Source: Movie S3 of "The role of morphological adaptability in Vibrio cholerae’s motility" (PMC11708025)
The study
The authors compare how two shapes of the cholera bacterium swim: the usual short, curved (comma-shaped) cells and long filamentous cells, which they induce with ampicillin. They use the O1 El Tor strain N16961 and film cells in media of different viscosity and where a liquid meets mucin.

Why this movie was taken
It shows the comma-shaped form at the border; a companion movie shows a filamentous cell. A flow chamber holds liquid bile next to 5% mucin, and bacteria start in the liquid. Single panel, dark-field microscopy (40x objective), no fluorescent marker: cells appear bright because they scatter light. Printed labels mark "Liquid" (left) and "Mucin" (right); the yellow dashed line between them appears to mark the border. Scale bar 5 µm. The methods give a recording rate of 90 frames per second; no clock is printed, and whether the movie keeps every recorded frame or plays at real speed is not stated.

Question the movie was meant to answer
How do comma-shaped cells move and distribute themselves in the liquid and at its border with mucin?

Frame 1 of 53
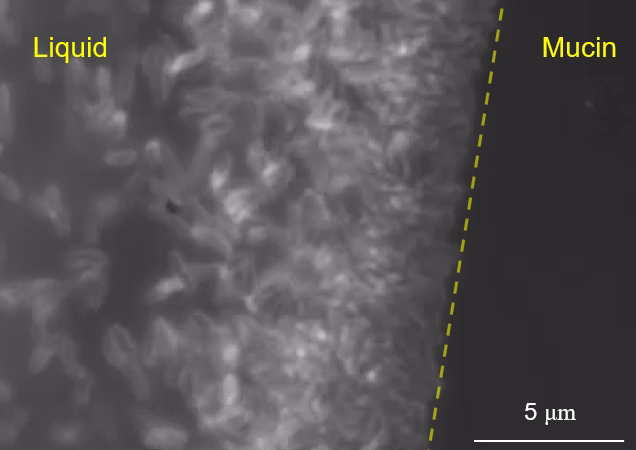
Comma-shaped *Vibrio cholerae* cells have crowded on the liquid side of a mucin border, and almost none are visible beyond it. Each cell is known to swim with a single sheathed polar flagellum, turned by a sodium-driven motor. Reversals and flicks of the flagellum redirect the cell, and its curved body is thought to help it move through gels. In the gut, the bacterium must leave the bile-containing lumen and cross mucus, a mesh of large, heavily glycosylated mucins, to reach the epithelium. The chamber reduces that problem to bile beside 5% mucin, testing whether short cells enter the gel, turn back or collect at its edge.

At this moment, overlapping cell bodies fill a band several micrometres deep along the border, thinning to scattered individuals and small clusters farther into the bile. The mucin side is nearly empty, apart from one faint speck that cannot be identified as a cell. This distribution suggests that the gel hinders entry, so swimmers probably arrive faster than they leave. Chemotaxis toward mucin components, or packing as the chamber was filled, could also produce it. Cell orientations look mixed, with no obvious common heading toward the mucin, but a single frame cannot show which cells are swimming or stuck.

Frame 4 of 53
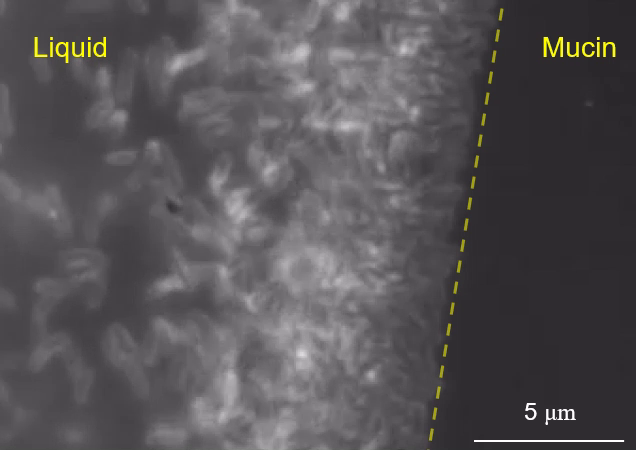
The crowd now separates into two groups: cells that hold their place and cells that keep moving among them. On the liquid side, many individuals and small clusters keep the same position and orientation throughout, so they are probably attached to the chamber wall. In other work, *V. cholerae* uses its MSHA pili to hold onto surfaces, but pili cannot be seen here.

Between these fixed cells, others change from frame to frame. An oblique cell body at the inner edge of the crowd is gone by the next frame, and hazy, out-of-focus cells come and go within the band. Because their neighbours stay put, bulk flow or stage drift is unlikely to explain this; flagellar swimming, including in and out of focus, fits better.

The turnover is most obvious a few micrometres back from the border, while several cells nearer to it persist. No cell visibly crosses into the mucin, and the speck there has not moved, so it shows no sign of swimming.

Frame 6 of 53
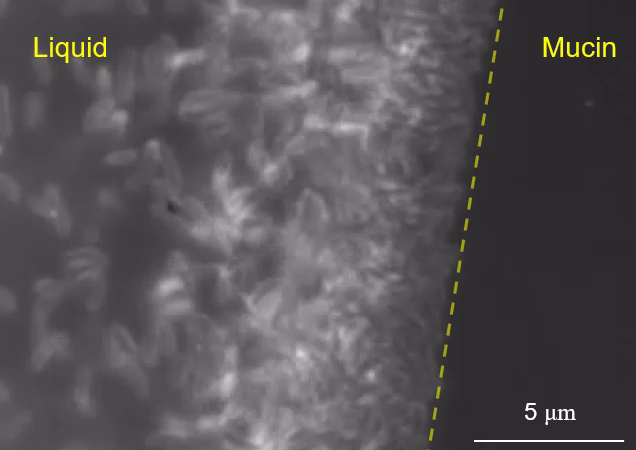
Motile cells keep exchanging places in the loose inner part of the crowd, while the layer against the mucin stays nearly unchanged. At the inner edge, one oblique body persists for a frame and is then replaced by two short, parallel bright bodies, either two cells or the two edges of one defocused cell. Deeper in the band, a hazy ring dissolves and a bright patch flares and fades, probably swimmers changing depth or tilt. Part of a cluster out in the bile also disappears while its neighbours hold still, so not every cell there is attached.

*V. cholerae* can swim at tens of micrometres per second or faster; if every 90-per-second frame was kept, a fast cell could move about a body length between frames, so individual paths and headings remain unclear.

The fine texture beside the border persists, suggesting that cells there are packed or slowed by the gel. None visibly enters the mucin.

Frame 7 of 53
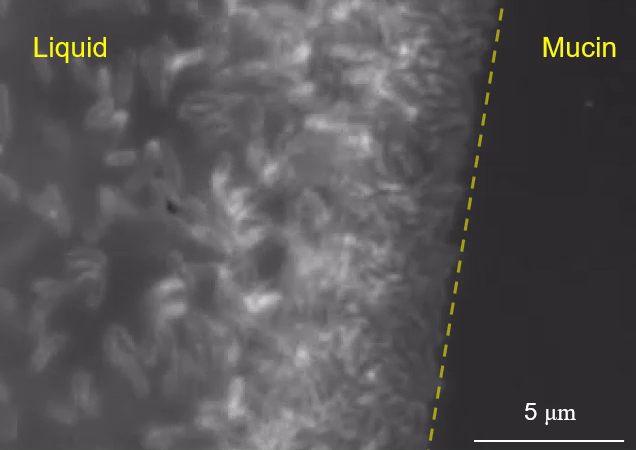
Swimmers keep reshuffling the loose part of the crowd, now opening a cell-sized gap a few micrometres back from the mucin. Just beside it, a compact bright body about 1 µm long replaces a dim, hazy wedge. A cell may have come into focus or tilted there, or a new one may have swum in; a single step cannot separate these. Above the gap, a diffuse clump resolves into several short bodies lying nearly side by side, so at least some neighbours have changed depth or angle.

The parallel pair at the inner edge stays in place, so whatever replaced the earlier oblique body is, for now, held or moving slowly. Their left ends now look joined by haze, which leans slightly toward one defocused cell, though two remain possible.

Against the border, the fine-textured layer changes little, and no cell visibly enters the mucin. Rearrangement thus remains greatest where cells have open liquid around them, consistent with crowding or the gel restricting motion nearer the edge.

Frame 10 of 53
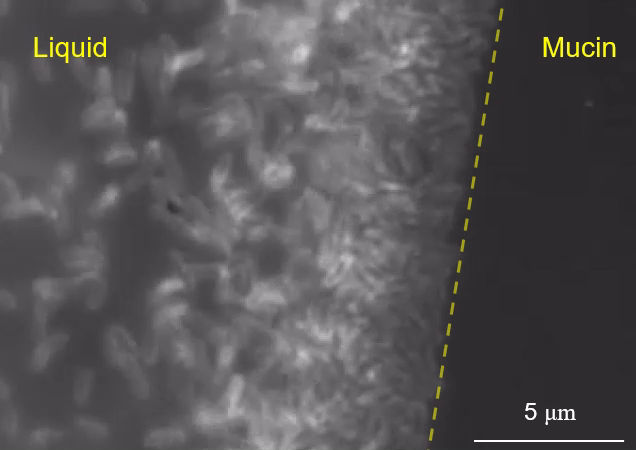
Swimmers pass over or among a resident layer of cells rather than carrying the whole crowd along. A few micrometres back from the mucin, the haze beside the gap lifts to reveal a patch of short, differently angled bodies that then holds its place. Out-of-focus swimmers probably veiled these cells and moved away. The compact body below the gap blurs within one step and stays diffuse, while an oblique body above it gives way to a small bright ring, fitting changes in depth or tilt, or replacement by another cell.

Out in the bile, a cell appears first as a dot, then as a short rod in nearly the same place, probably tipping from end-on toward the focal plane. Other bright bodies last only two frames. The parallel pair still persists, strengthening the case that it is held there.

Despite this traffic, no cell visibly enters the mucin, and the border layer barely changes.

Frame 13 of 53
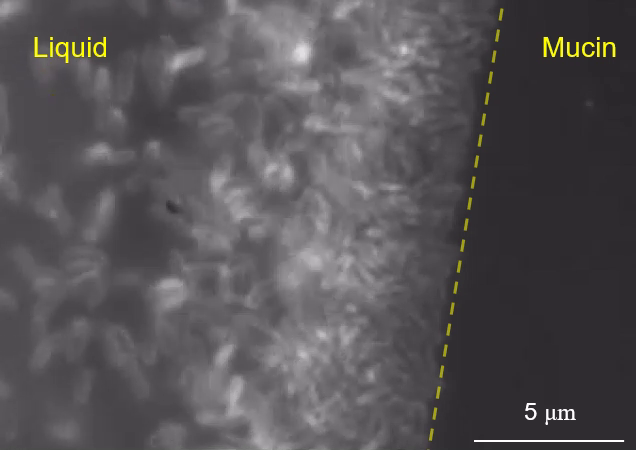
One swimmer probably crosses the loose part of the crowd toward the denser layer. The diffuse body below the gap stretches into an oblique streak pointing toward the mucin, lengthens along that line in the next frame, then gives way to a hazy patch nearly 2 µm from where it began. If every 90-per-second frame was kept, the average is roughly 50 µm/s, but most of the shift falls in one step, when the streak's front jumps about 1.5 µm (near 140 µm/s). The mean in buffer is 94 µm/s [PMC8478464], so successive cells or a skipped frame could also give this sequence. The haze partly covers the gap and the resident cells beyond it, as expected if the swimmer moved out of focus over them instead of pushing them aside.

The parallel pair collapses into one compact bright body, weakening the earlier case for a fixed pair: either one cell changed depth or tilt, or the second left. Out in the bile, an oblique rod vanishes into haze for one frame and returns almost in place, so it was probably veiled or rocking while tethered.

The suspected trace ends within the crowd, and no cell visibly enters the mucin.

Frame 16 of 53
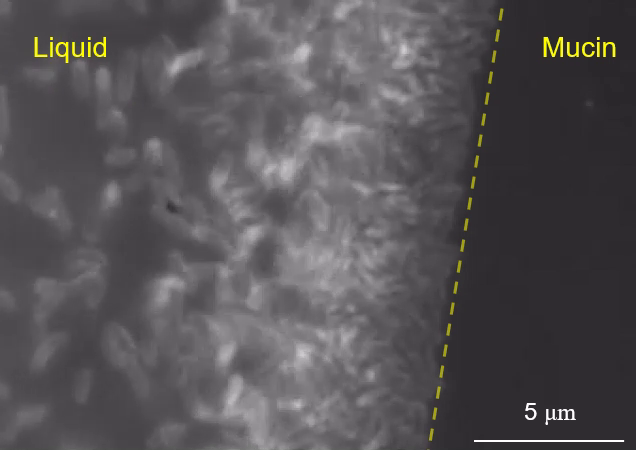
The resident cells keep their places as passing swimmers move off, supporting the picture of traffic over a mostly held layer. The haze at the end of the suspected swimmer's path clears within one frame, reopening the gap and showing the same row of short, angled bodies beside it. That cell probably swam out of focus or deeper into the crowd, but no trace shows which way it went. Farther toward the top of the band, a bright, bent body about 2 µm long appears only in the latest frame, perhaps a new arrival or overlapping cells.

In the bile, one bright cell leaves while the rod beside it stays. The oblique rod thought to be tethered disappears, then a small spot brightens near its former upper end. It may have swung end-on about an attached pole, though replacement by another cell is possible. The compact remnant of the parallel pair becomes hooked and keeps that shape, perhaps a curved cell turning side-on.

The border layer barely changes, and no cell visibly enters the mucin.

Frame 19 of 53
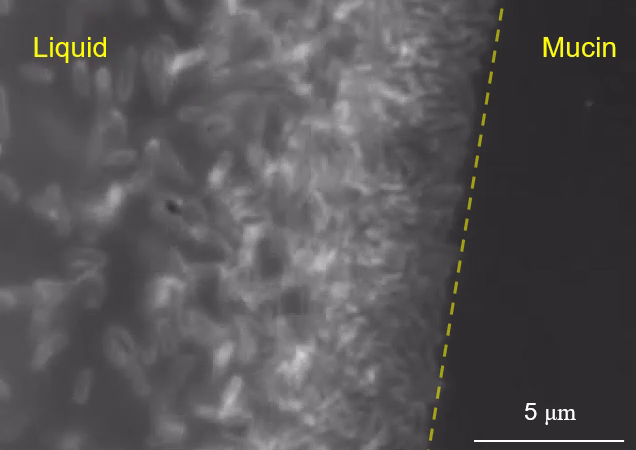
The tethered-cell idea gains support in the bile, where the small spot dims and an oblique rod then reappears in almost the same place and stays for two frames. One cell held at a pole and rocking about it, perhaps as its flagellum turns against the attachment, explains this better than repeated replacement.

The bright, bent body toward the top of the band was not a lasting arrival: it breaks up over two frames, leaving smaller bodies at different angles. It was probably overlapping swimmers passing over residents. The row of short, angled bodies below it persists, and a second cell-sized gap opens near the first, so the loose zone continues to turn over around held cells.

The dense layer is not entirely static either. A darker patch appears roughly 2–3 µm from the mucin and persists, so cells there probably left or changed depth. Still, none visibly enters the gel.

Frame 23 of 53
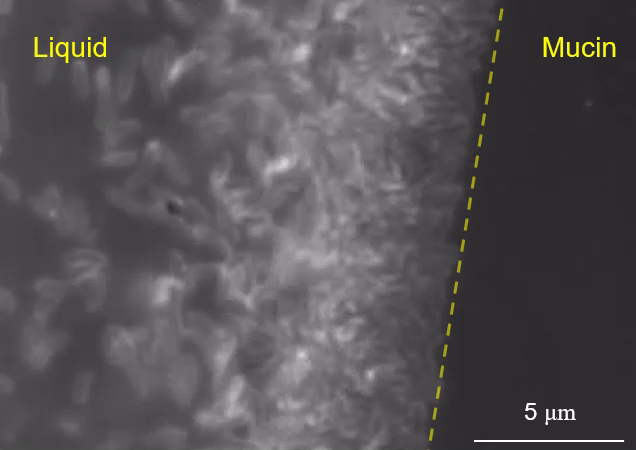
The probably tethered cell in the bile now seems to swing around a held pole. Its upper end stays within about half a micrometre while the rest of the body first points away from the mucin, then lies below that end as a visibly curved rod, and finally, more faintly, points toward the mucin. A flagellum turning against an attachment could produce this sweep of a right angle or more in three frames, but one intermediate shape is L-like and blurred, so a second cell passing through remains possible.

In the loose crowd, swimmers close the first cell-sized gap, haze largely veils the second, and new dark spaces open nearby. The gaps are therefore temporary openings in traffic, not fixed features of the gel. A neighbouring bright cell pair or clump condenses into one short body that changes angle without travelling far.

The fine-textured border layer and its darker patch persist, and no cell visibly enters the mucin.

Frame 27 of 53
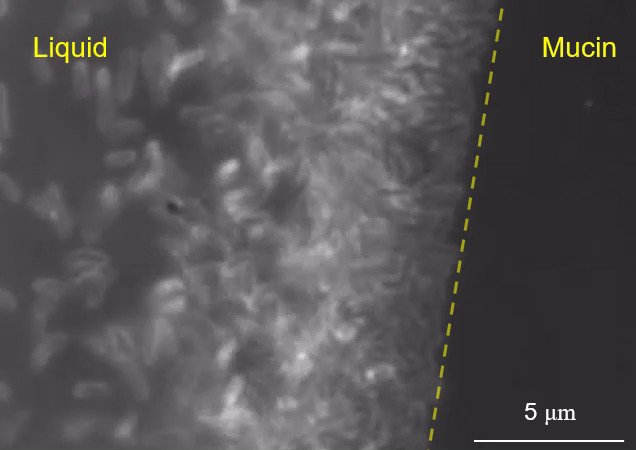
A resident of the crowd's inner edge begins to shift after holding still since the movie began. It had kept its upright, slightly slanted pose to within about 0.1 µm. A bright body now flashes beside the dark speck, about 1.4 µm farther into the bile; one frame later the resident brightens, then a compact oblique body lies about half a micrometre away and the old spot dims. A swimmer may have struck or replaced the resident, or the resident may have worked loose by itself; one flash is too little to call a run that slowed.

In the bile, the tethered cell appears as a bright rod leaning away from the mucin, then shrinks to a spot and haze, and ends as a spot almost in place, which supports pivoting. Toward the lower bile, a rod about 1.3 µm long gives a clearer case. Having stood nearly upright for many frames, it swings through roughly 65° within three frames and then lies across its old axis, with the lower, bile-side end held. Attachment at one pole with a sudden turn of the body explains this well.

The hooked body at the inner edge becomes two parallel bodies again, favouring one held cell changing depth or tilt. The border layer holds, and no cell visibly enters the mucin.

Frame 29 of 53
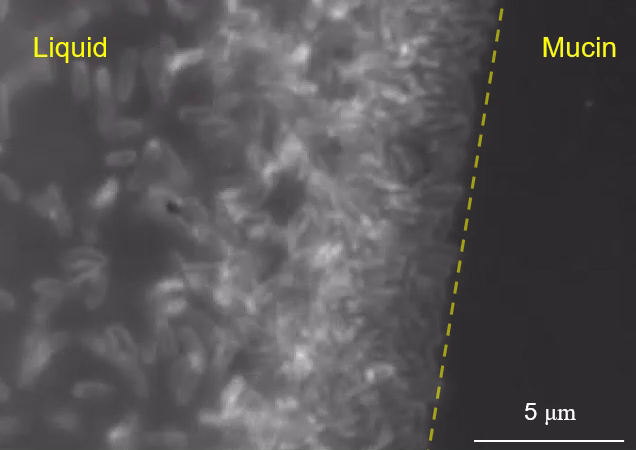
The long-held resident at the crowd's inner edge leaves view. Its body rotates from oblique to almost flat while shifting less than 0.2 µm, and one frame later it is gone, with darkness where it had sat. It could have detached and swum off, since a flagellar reversal and flick can turn a cell by about 90° [PMC8478464], but contact with a neighbour or tilting out of focus fits too, and no exit path is visible.

The tethered cell in the bile lengthens from a spot into a curved, upright rod, then shortens and slants away from the mucin, all within about half a micrometre, so pivoting continues. About 2 µm nearer the crowd, a second cell keeps a fixed upper tip; the curved body below it, leaning away from the gel, holds for one frame and then fades to a spot with faint haze. That may be a second tethered cell tilting, or a swimmer passing the tip. The rod that swung flat toward the lower bile stays flat.

The parallel pair tilts slightly but stays. The first gap clears and a dark space above it, toward the top of the loose zone, is open again, while another farther down fills with haze. The border layer holds; no cell visibly enters the mucin.

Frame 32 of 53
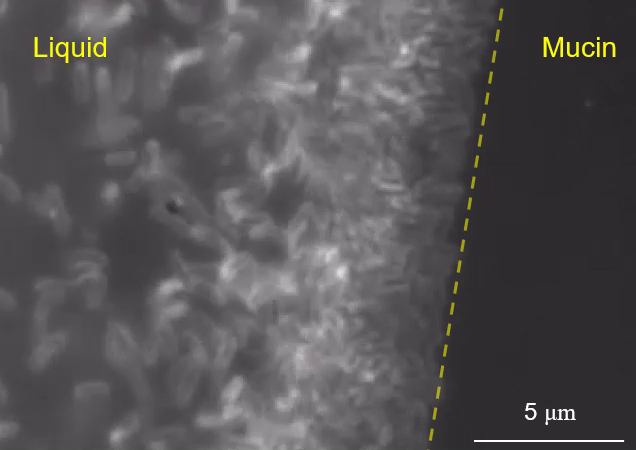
The tethered cell in the bile keeps swinging about its upper end. Its slanted body stands upright, becomes a longer, curved rod leaning away from the mucin, then shrinks to a small spot close to that rod's upper end. The upper end stays within about 0.4 µm throughout, as expected of one comma-shaped cell pivoting on an attached pole and tipping nearly end-on, although a swimmer departing past another cell could look similar. In other work, cells held by MSHA pili circle about a fixed point while the rest of the body keeps moving [PMC8282333]. The second cell, nearer the crowd, keeps its upper tip in place while a body extends from it toward the mucin for one frame, then fades.

In the loose crowd, a horizontal body crosses the lower gap for one frame before it partly reopens, and an upright bright cell farther down also lasts one frame; both fit swimmers passing over residents. The upper gap stays open, and the parallel pair remains with only a slight tilt.

About 2.7 µm from the border, beside the darker patch, several short cells become visible side by side, pointing roughly toward the gel. They hold for two frames, so that layer still rearranges locally, but none visibly enters the mucin.

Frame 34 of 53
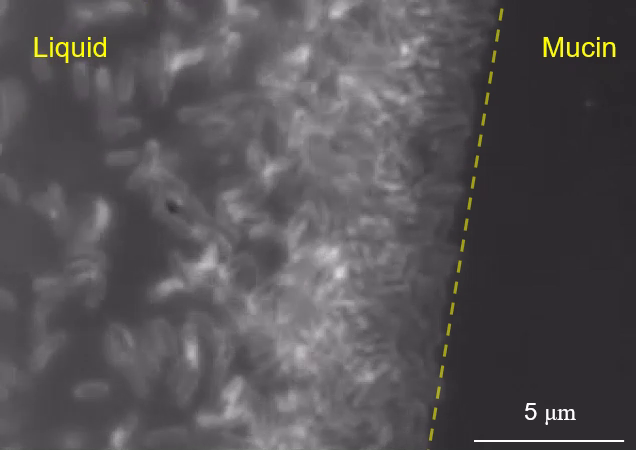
Held and swimming cells keep changing the loose zone locally without the crowd advancing into the mucin. In the bile, the tethered cell goes from a spot to a short rod, then to a longer, curved, nearly upright rod. Its centre shifts by about 0.5 and then 0.8 µm, and its upper end now moves too, which weakens the pivot reading: a loosely held cell, a cell working free, or a swimmer tipping side-on also fits.

At the crowd's inner edge, one body of the parallel pair disappears while the other stays almost in place, so depth changes or a departing partner both remain possible. Just nearer the gel, bright haze clears to reveal smaller bodies, probably residents that had been veiled by passing cells. A bright body beside them then changes angle, while an upright cell newly brightens farther down.

The upper gap partly fills as the lower one clears. The short cells near the darker patch become less distinct, but none visibly enters the mucin.

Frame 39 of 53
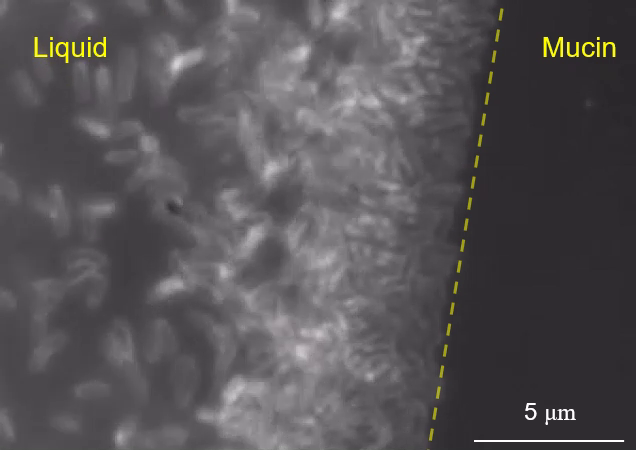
Swimmers keep leaving and replacing one another around held residents, and the tethered cell now looks less securely held. Its curved, upright body fades to a broad haze, is gone for about three frames, then a rod lying across its old axis appears in nearly the same place. Departure and replacement fit at least as well as pivoting, though a cell tipping out of focus and back would look similar.

At the crowd's inner edge, one bright body swings flatter and fades over about three frames while its oblique neighbour barely moves, so a motile or loosely held cell probably left a firmly held one. Both gaps end open; an oblique cell now lies along the lower gap's bile side.

Toward the bottom of the loose zone, a few distinct bodies become a larger bright clump lasting three frames, perhaps arriving swimmers layered over residents. Near the gel, short cells partly obscure the darker patch, so it too was temporary. None visibly enters the mucin.

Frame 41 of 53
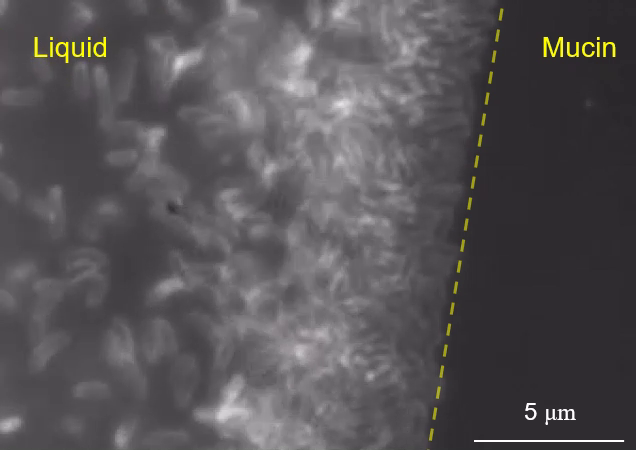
The loose zone keeps turning over as swimmers, or cells held only weakly, reorient and leave around steadier neighbours. The oblique cell beside the lower gap lasts no longer: one frame later a flatter body lies about half a micrometre nearer the gel, then only a small hazy spot remains. One cell turning and tipping or swimming out of focus would fit, as would two successive cells. The upper gap fills with haze and reopens within two frames, the timing expected of a defocused swimmer passing over it, while a long upright body above it fades and a curved one brightens nearby.

In the bile, the crosswise rod at the tethered cell's site shrinks to a spot and then haze, so it was tipping or leaving. Another spot brightens and elongates almost in place, which favours a held cell tilting.

The bright clump toward the bottom thins for one frame to a compact oblique body, which had been there all along, then brightens again as a flat body joins its lower end. Swimmers are probably layering over a held cell. The border layer holds, and no cell visibly enters the mucin.

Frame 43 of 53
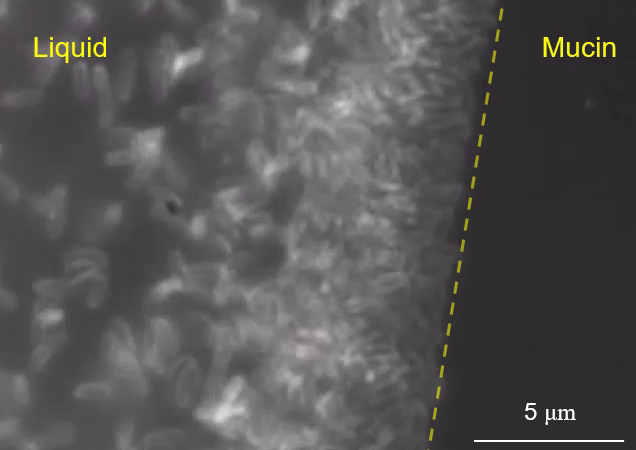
Swimmers clear from parts of the loose zone and uncover residents that have kept their places. Just nearer the gel than the upper gap, haze veils a row of short, nearly parallel cells for one frame, then lifts to show them again, so they were probably covered by a passing cell rather than displaced. The lower gap widens as its haze clears, and another dark space opens above the bottom clump. The clump's hazy gel-facing side thins while its bright oblique body remains, strengthening the view that swimmers had been layered over a held cell.

The curved body that had brightened above the gaps fades within two frames, consistent with a swimmer leaving focus. A compact cell appears beside the dark speck, and another brightens farther out in the bile. Each is seen only in the latest frame, so arrival and tipping into view remain equally possible.

The layer against the border holds, and no cell visibly enters the mucin: exchange stays within the liquid-side crowd.

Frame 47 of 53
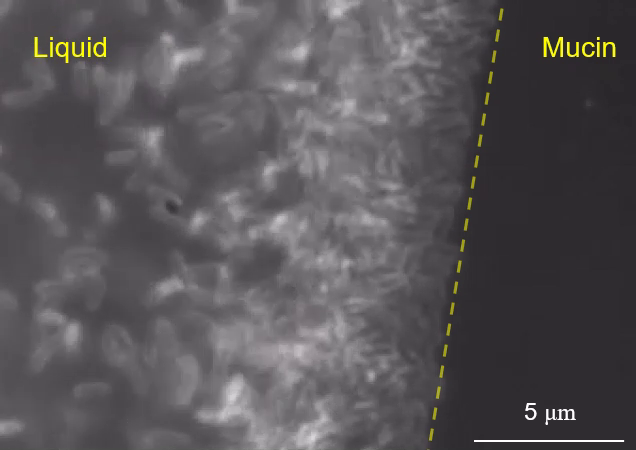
Held cells outlast passing swimmers again, and one in the bile seems to tilt where it sits. At the site where the tethered cell had pivoted, farther out than the dark speck, a body dims, becomes a bright upright rod for two frames, then shortens and slants while shifting less than a body length, as expected of a cell tipping about a weak attachment; it may be the same cell back in focus or a successor. The compact cell beside the speck, first seen one interval ago, has stayed, so it is held or barely moving. Several hazy, loop-shaped cells also keep their places, probably held slightly out of focus, so haze alone does not identify a swimmer.

Traffic continues around them. An oblique body lies across the lower gap for one frame and is gone the next, fitting a fast swimmer. Haze fills the space above the bottom clump and largely remains, so cells there linger longer or keep arriving. A bright clump in the bile thins while its neighbouring rod stays.

The border layer holds, and no cell visibly enters the mucin.

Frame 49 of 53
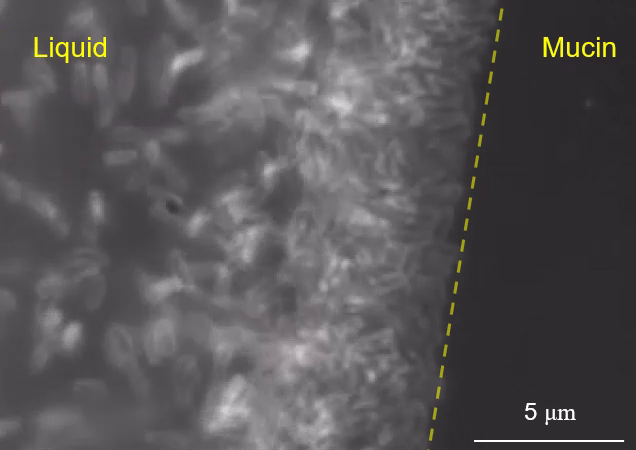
Residents and swimmers still sort themselves by persistence, while openings in the loose zone shift with the traffic. A curved body arches over the lower gap's upper edge for one frame, then a bright oblique body lies along its bile side and narrows it. This could be one cell turning or two cells passing in succession. Darkness spreads below the upper gap, and a small space above the bottom clump clears for two frames, so the cells hazing that spot did not linger as I suggested.

In the bile, the cell farther out than the speck lengthens into a curved, upright comma, then shortens again within about a quarter of a micrometre of its starting place. That supports weak attachment with tilting. The compact cell beside the speck stays. Of the hazy loop-shaped cells, one persists but its brightest neighbour fades, so not all of them were held.

The border layer holds, and no cell visibly enters the mucin.

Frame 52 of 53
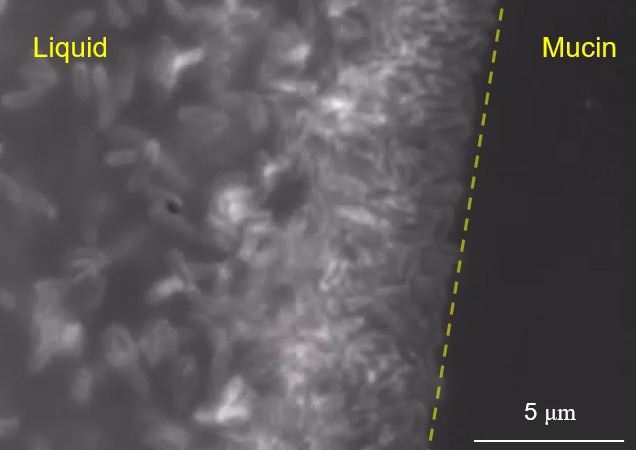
Two cells that I had read as held leave view, so persistence over a few frames was not proof of firm attachment. The compact cell beside the dark speck stays for one more frame and then vanishes. The cell farther out shrinks, slants and fades over two. Either could have detached and swum off or tilted out of focus.

One attached cell does the opposite. The rod toward the lower bile, which had lain flat since it swung over, blurs for a frame and stands nearly upright again at about its original angle and place. Swinging both ways between two resting poses, with the bile-side end held, strongly favours a single cell tethered at one pole. The bright rod at the crowd's inner edge keeps its place and angle, so attachment strength probably varies.

In the loose zone, a flat, hazy body crosses the lower gap for one frame, the gap reopens as a round dark space, then haze fills it. Beside the upper gap, a bright rounded body appears only in the latest frame, probably a defocused or overlapping arrival.

The border layer holds and no cell visibly enters the mucin. If every 90-per-second frame was kept, the movie covers only about 0.6 s: it shows rapid exchange on the liquid side, but cannot rule out slower or rarer entry.

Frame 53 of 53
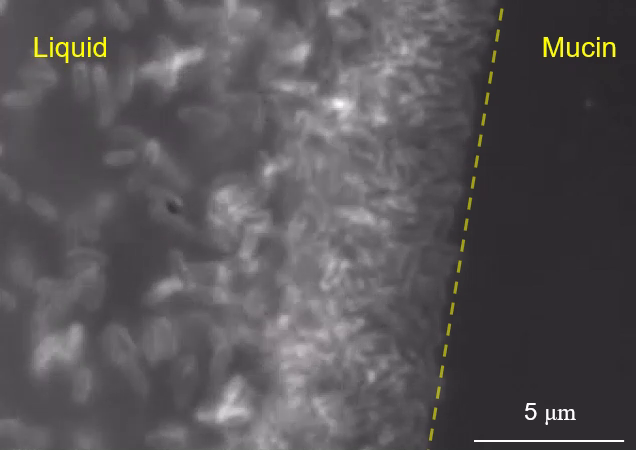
Swimmers are still trading places on the liquid side as the movie ends, and the crowd has not advanced into the mucin. The bright rounded body beside the upper gap breaks up within one frame into several smaller, angled bodies, so it was probably a defocused swimmer or brief overlap above residents. Haze narrows the gap itself, again a sign of passing traffic.

Out in the bile, a hazy clump gives way to an irregular bright body with an upright arm, and a compact bright cell farther toward the top appears longer; turning, arrival or overlap would each fit. The bright rod at the inner edge and the V-shaped pair below it keep their places, so some cells remain held.

The border layer and the mucin speck are unchanged, and no cell has visibly entered the gel. The comma-shaped cells therefore collect and mix at the edge over this short record, probably because 5% mucin hinders entry, though chemotaxis or filling of the chamber could also have built the crowd.

